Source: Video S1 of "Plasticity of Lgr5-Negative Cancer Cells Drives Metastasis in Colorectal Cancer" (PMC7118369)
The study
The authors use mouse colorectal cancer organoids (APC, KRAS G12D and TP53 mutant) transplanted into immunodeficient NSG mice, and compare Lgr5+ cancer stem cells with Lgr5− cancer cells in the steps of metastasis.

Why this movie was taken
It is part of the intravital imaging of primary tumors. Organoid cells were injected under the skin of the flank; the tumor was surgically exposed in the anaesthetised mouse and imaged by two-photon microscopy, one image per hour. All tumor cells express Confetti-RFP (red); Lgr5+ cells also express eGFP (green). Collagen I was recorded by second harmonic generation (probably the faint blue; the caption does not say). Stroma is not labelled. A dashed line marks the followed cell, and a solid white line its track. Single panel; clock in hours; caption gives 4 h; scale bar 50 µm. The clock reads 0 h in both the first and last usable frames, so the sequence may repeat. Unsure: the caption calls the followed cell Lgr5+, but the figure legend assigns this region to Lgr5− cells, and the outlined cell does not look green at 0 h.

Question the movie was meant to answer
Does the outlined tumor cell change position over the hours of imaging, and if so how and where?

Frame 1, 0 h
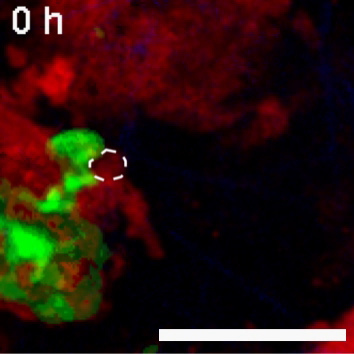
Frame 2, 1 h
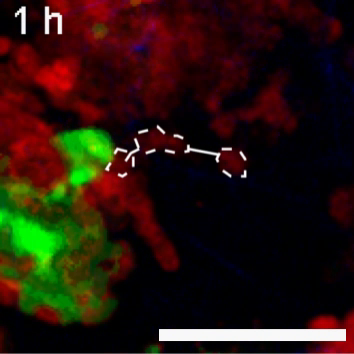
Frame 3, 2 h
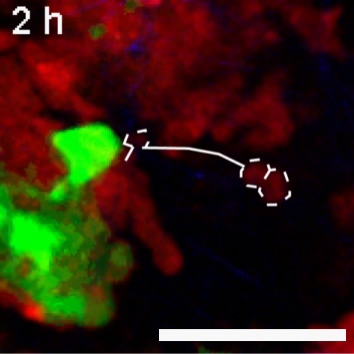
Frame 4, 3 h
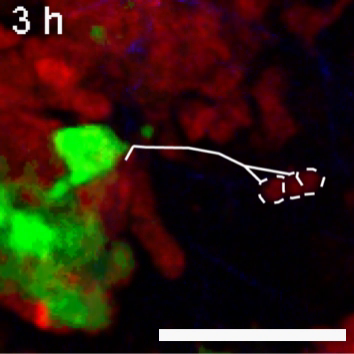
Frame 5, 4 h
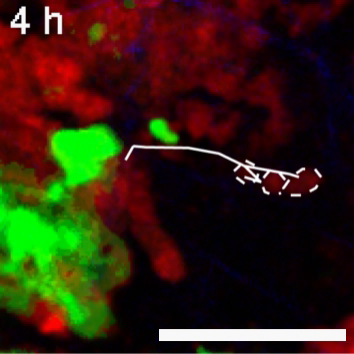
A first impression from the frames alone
RFP+ cells without clear eGFP leave the border as a small file, with one fast early advance. Frames: one outlined cell touches the Lgr5+ chain at 0 h. Three outlined RFP+ bodies lie along one route at 1 h, two touching bodies at 2 h, and a compact group at 3-4 h whose front is about 54 µm from the start. Main collagen fibres shift about 2 µm or less, so drift does not explain this. Knowledge: tumor cells can stream one behind another along shared tracks. Inference: several Lgr5− cells may use one exit beside Lgr5+ neighbours that mostly stay attached. Only one start is outlined, so hourly images do not prove identity, and division or cells entering focus remain possible.

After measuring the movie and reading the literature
Two or three tumor cells near one exit
In one event, two or three red, non-green tumor cells appear beside a stem-like patch within one unfilmed hour, then cluster and slow down, but hourly pictures with changing focus cannot show that they left one behind another.

The tests that a 'file through one exit' needs (identity across the first hour, a z-stack at 0 h, a nuclear count) cannot be run on this movie. It is five hourly images looped three times and shows one event with two or three cells.

What is seen: at 0 h one red cell is outlined at the border beside bright Lgr5+ cells, and the route ahead is dark even at high gain. At 1 h a long red body lies just outside the border and a round one about 33 um from the start. At 2 h the mid-route body is gone and two touching bodies lie further out. At 3-4 h a compact group of about two cells plus fragments has nearly stopped. Front steps are 33, 13, 9.5 and 1.9 um if it is one cell. The bodies show no displayed green, but that channel looks masked and was bleed-through corrected.

What speaks against the reading: a nearly stationary red body at the right edge brightens from 13 to 33 in the same first hour and fades by 3 h. In a blob test, 3 of 4 isolated red blobs at 1 h had no red nearby an hour earlier, and one of those three is this off-track body. Blobs without predecessors are common in all four movies (5-7 per movie), and the rear piece at 4 h is another. Entry into focus is therefore a serious rival (about 38%).

What speaks for real motion: lateral drift is about 2 um at most, the bodies keep advancing after 1 h, and other tracks in the same field jump at other hours. I put outward movement of two or three cells at about 50%. Their common origin, order of exit, any role of Lgr5+ neighbours and any guidance by collagen are untested.

The pattern is not special to Lgr5- cells: mmc3 shows rows containing green. There a green body also stays at the drawn start while the track leaves it, which warns against hourly linking.

The paper already prints the event in Figure 2B ROI1, labelled Lgr5-; the video caption is evidently swapped. Figure 2C shows other rows, and Figure S2A plots a fastest first hour. Head-to-tail strands and streaming are known in breast tumors.

Micrometre values are approximate: the 50-um bars of three movies of one field disagree after registration, giving 46-63 um for the same advance. This is an ordinary, already illustrated event.

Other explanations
1. Some or all bodies came from above or below the plane (about 38%). For: stationary body rises 13 to 33 at 0-1 h and falls by 3 h; off-track blob appears in the same hour; upper red mass changes shape; Z correction was manual. Against: bodies keep shifting outward at 1-3 h and stay visible while the stationary body fades.

2. One cell left and divided or fragmented (about 5%). For: one start, three pieces later. Against: two bodies already lie about 15-22 um apart at 1 h; no mitosis is seen. No nuclear marker, so untested.

3. Outline or linking error as the whole explanation (about 7%). For: in mmc3 a green body stays at the drawn orange start at 1-4 h (236-241,83-87; 218,84 at 0 h) while the track leaves, and a red row already lay ahead at 0 h. Against: the S1 bodies are real pixels, independent of the outlines.

4. Lateral drift: rejected, about 2 um at most.

5. Collagen guidance (a cause, not an alternative): untested. A faint blue line slopes 8.5 degrees and the route 18 degrees; bodies lie 2.9-6.7 um from the brightest blue points, so contact is not shown.

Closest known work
- PMC7118369 (source, opened): nearest. Same cells and route in Fig 2B ROI1, rows of cells in 2C, first-hour speed in S2A. Differs: calls S1 single escaping cells and makes no shared-exit claim.
- PMC6176993 (opened in passages): intravital breast spheroids, strands with head-to-tail alignment, often along collagen, then single-cell detachment. Differs: breast, no Lgr5 marker.
- PMC8234170 (opened in passages): streaming of mammary tumor cells on thin collagen fibres, alternating with macrophages. Differs: tissue, visible macrophages.
- Patsialou 2013 (streaming), cited by the source and PMC8234170: not opened.
Left as new: only the suggestion that cells in succession use one exit beside attached Lgr5+ cells, which this movie does not test.

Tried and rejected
- Lateral drift as cause: about 2 um at most.
- Loops as extra data: 3 copies of 5 images.
- Focus as the sole cause: not rejected; weakened by differing jump times, strengthened by the blob test.
- Blob-appearance test as proof of migration: rejected, since off-track blobs also appear.
- Continued recruitment: no sign; outer group 96-100 um2 at 2-4 h.
- Lgr5- specificity: not supported; mmc3 rows contain green.
- Collagen contact: inconclusive.

